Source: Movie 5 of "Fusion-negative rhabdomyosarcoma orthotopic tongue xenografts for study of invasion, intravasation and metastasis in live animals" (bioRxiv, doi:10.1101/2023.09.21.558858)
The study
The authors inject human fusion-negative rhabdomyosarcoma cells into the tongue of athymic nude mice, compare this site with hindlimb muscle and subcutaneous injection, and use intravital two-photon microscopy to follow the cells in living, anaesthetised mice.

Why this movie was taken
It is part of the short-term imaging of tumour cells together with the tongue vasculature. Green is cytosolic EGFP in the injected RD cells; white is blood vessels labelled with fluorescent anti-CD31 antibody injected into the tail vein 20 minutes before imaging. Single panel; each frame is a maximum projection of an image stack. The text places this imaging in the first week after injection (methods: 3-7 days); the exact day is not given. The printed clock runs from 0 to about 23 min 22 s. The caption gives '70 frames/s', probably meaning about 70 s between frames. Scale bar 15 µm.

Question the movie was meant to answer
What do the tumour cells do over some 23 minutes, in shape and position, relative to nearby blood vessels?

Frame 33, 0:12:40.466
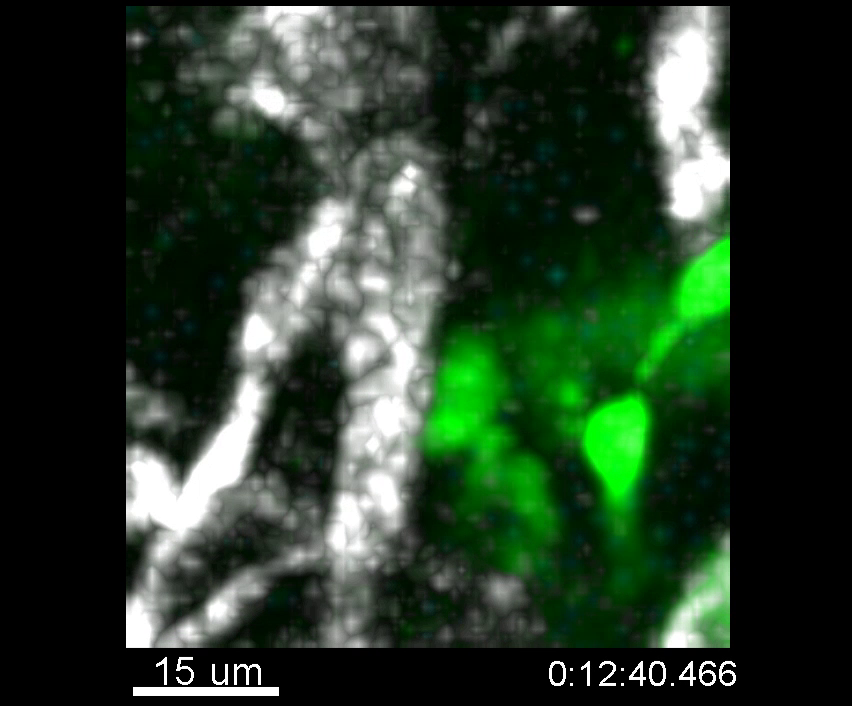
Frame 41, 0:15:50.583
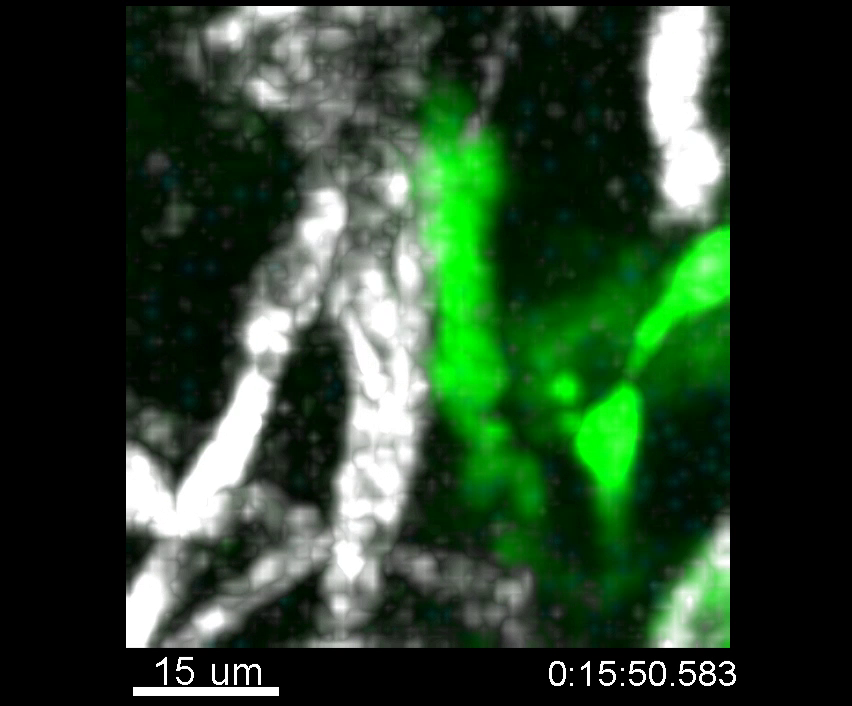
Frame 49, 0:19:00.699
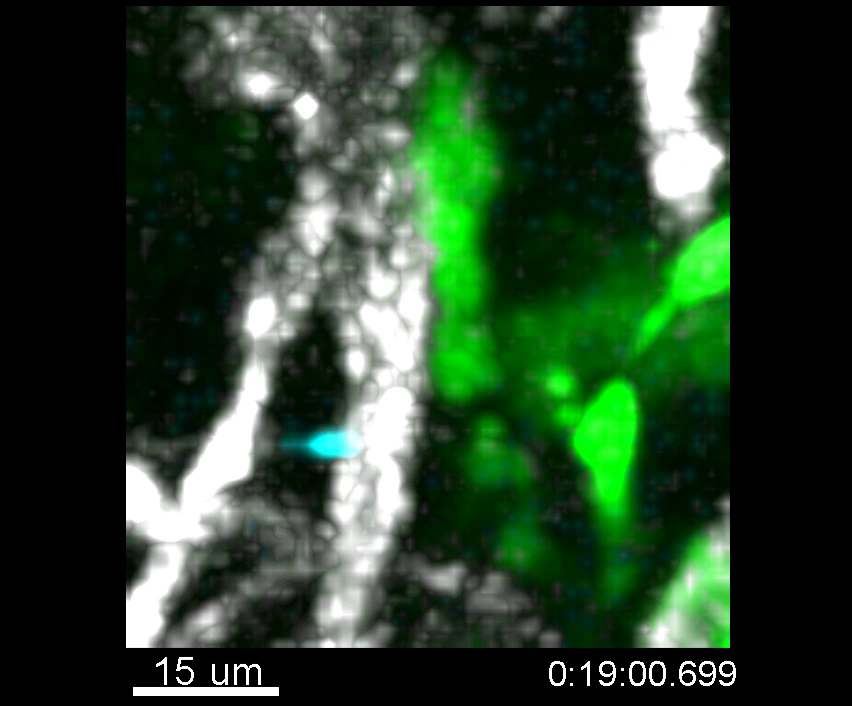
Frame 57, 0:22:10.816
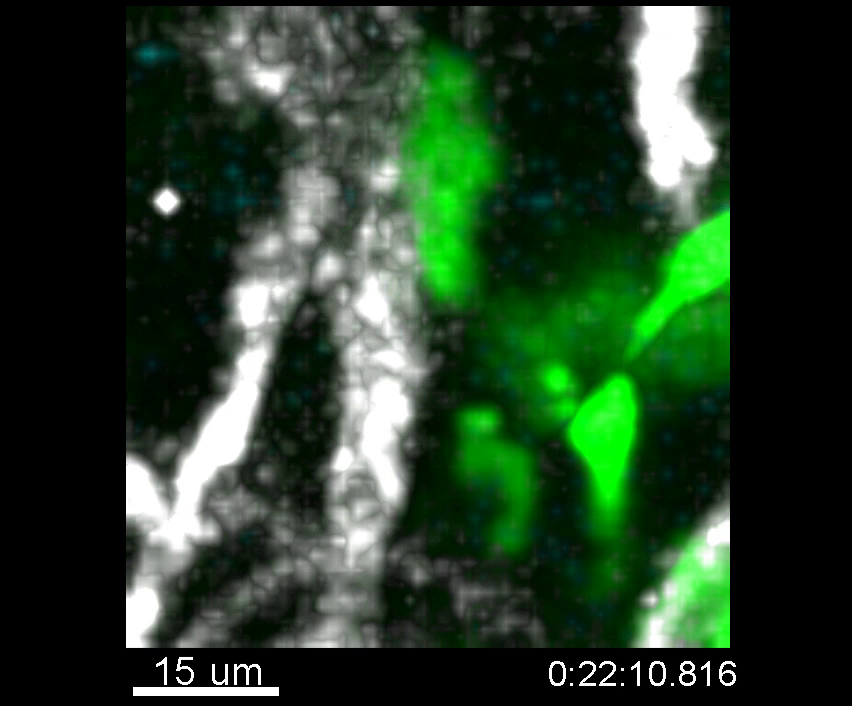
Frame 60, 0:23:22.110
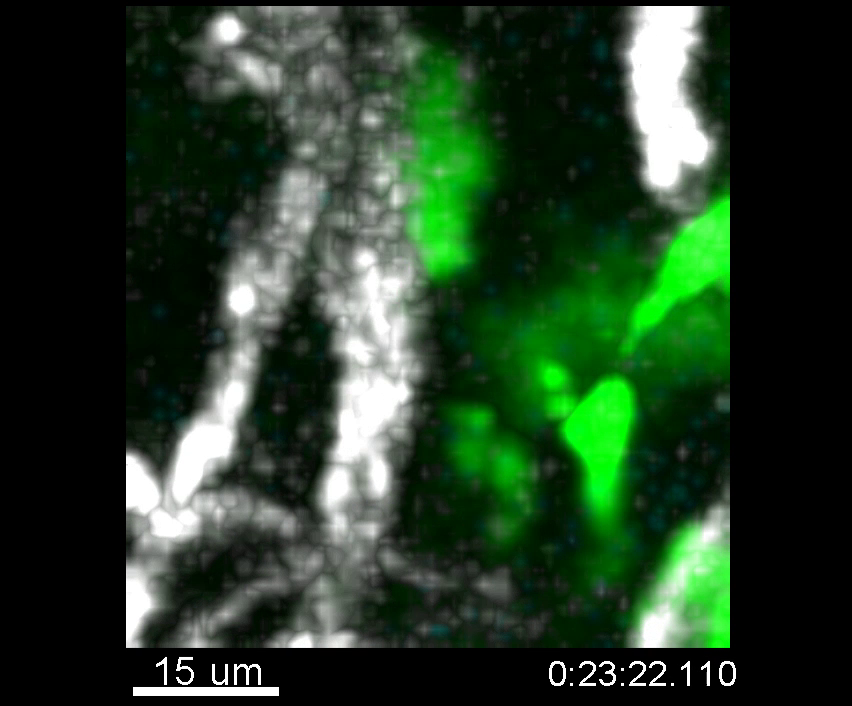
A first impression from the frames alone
Extend, stall, then rear withdrawal along a capillary: possible whole-cell translocation within about 12 minutes. Seen: a short lobe appears beside the limb at about frame 29, stretches into a column over 30 µm long by frame 41, then holds its front while its rear recedes, ending as a spindle further along the vessel. The EGFP bulk at frame 60 lies roughly 20 µm beyond the lobe of frame 33, while the arch drifts far less. Inference: front advance followed by rear withdrawal is the order expected of a cell crawling along the perivascular space, so this may be net migration and more than a protrusion. Against this, EGFP rises then falls, so the cell may only be tilting through the imaged depth.

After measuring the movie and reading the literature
Tumour cell material shifts along a tongue capillary
In one event in one mouse tongue movie, fluorescent tumour-cell material stretched about 30 µm along a capillary in about five minutes, stopped, and then vanished from its trailing end, which may be a cell moving along the vessel or a long cell partly leaving the imaged view.

What the claim needs cannot be tested here: whether a nucleus advanced and whether fluorescence was conserved through depth. Only maximum projections exist. Two substitutes that could be run came out against it.

The event is nevertheless real, as 1 event in 1 field. The movie holds 31 distinct images about 47 s apart, consistent with the times in Fig 7I. After registration to the CD31-labelled capillary, the green front goes from 38 µm to 9 µm below the top of the field between 11 and 16 min, reaches about 5 µm and stays, inside the field. From about 18 min the trailing edge of the column climbs from 42 to 30 µm. The centre of the column ends about 20 µm further on, while the vessel drifts less than 1.5 µm. The rear darkens as a moving edge while the column just ahead stays bright, and neighbouring green does not fade in step, so bleaching and whole-field focus drift are poor explanations.

Three measurements count against whole-cell movement. A hooked green body, from which the lobe emerges, is still there at the end: r=0.89 between frames 27 and 57, 2 µm apart, similar brightness. The front half gains only about 18% of the fluorescence the rear half loses. Texture in the front does not flow forward while the rear recedes: 1.2 µm over ten frames, within the scatter, although the method recovers an imposed 2 µm shift. Thickening in depth would be invisible, so these weaken the reading without refuting it. For it, the part that survives is the far end; a protrusion pulling back to the hook would lose its tip first.

I put net movement of most of the column at about 45%, a long cell partly leaving the imaged depth at 35%, and transport in an unlabelled channel or a host cell carrying EGFP at 15%. Whether the hook is the same cell is undecided; cause and mechanism are untested.

It repeats in 0 of 5 other movies opened. In Movie 6, the only other one with CD31 vessels, a thin protrusion extends but the body moves only about 2 µm along the vessel.

The source paper already says cells travelled along blood vessels, citing this movie. Fig 7I follows this same front and stops at 15:34, before the rear recedes. Perivascular migration of tumour cells in vivo is known from brain tumours. What is left is the unreported second half of one event, and evidence that the movie supports 'travel' less firmly than the text implies. The raw stack with a nuclear marker would settle it.

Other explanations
1. A long cell or protrusion whose near part sinks out of the imaged depth or thins below detection, with no net movement: about 35%. For: hook stays, EGFP not conserved, front texture static, vessel parts change with depth, Movies 4 and 6 show protrusions with a body that stays. Against: sharp, progressive rear edge; CD31 in the adjacent limb falls only 12% (226 at f45 to 199 at f57) while the rear EGFP falls about three quarters, so a shift of the whole field is excluded but a tilt of the cell alone is not.

2. Passive transport or squeezing in an unlabelled channel such as a lymphatic, or a host cell carrying EGFP: about 15%. For: a peak front step of about 16 µm/min, against an HT1080 population average of 0.4 µm/min in collagen (front speed and mean cell speed are not the same quantity). Against: stop and slow rear. LYVE-1 not displayed; untested.

3. Registration, bleaching, splicing or duplicate frames: about 5%. Duplicates only halve the sampling.

Whether the hook is the same cell or a second one cannot be decided; this cuts across the leading explanation and rival 1.

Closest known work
Nearest: the source preprint itself (opened), same event and same claim of travel along vessels. Left as new: only the later phase (stop, rear loss, hook that stays) in 1 event, plus three measurements that weaken the claim.

- PMC4924994 (opened at passages): intravital imaging over 6 h of single glioblastoma stem-like cells migrating along brain vessels. Same: tumour cells moving perivascularly in vivo. Differs: tumour, organ, time scale.
- PMC4822155 (opened at passages): melanoma spread on outer vessel walls in mouse brain, mean 21 µm/day; not minute by minute.
- PMC6627020 (opened at passages): HT1080 stepwise translocation in confinement, rear release and speed peaks, in vitro.
- PMC11387418 (abstract only): perivascular glioblastoma invasion.
- PMC12984940 (abstract only): FN-RMS spheroid invasion in collagen, no vessels.

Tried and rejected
- Clipping at the top: a first crop suggested it; on the full field the front stops about 5 µm inside.
- Lateral drift: under 1.5 µm after f29.
- Bleaching or whole-field focus shift: neighbours did not fade in step.
- Wrong clock: supported by Fig 7I times.
- EGFP transfer as proof of translocation: failed, 18%.
- Forward flow of texture in the front: failed, near zero, with a working positive control.
- Repeat in other movies: 0 of 5.
- Movie 6 body: first segmentation merged with neighbours; repeated with a stricter threshold.
- Not runnable: depth, nucleus, lumen, LYVE-1.

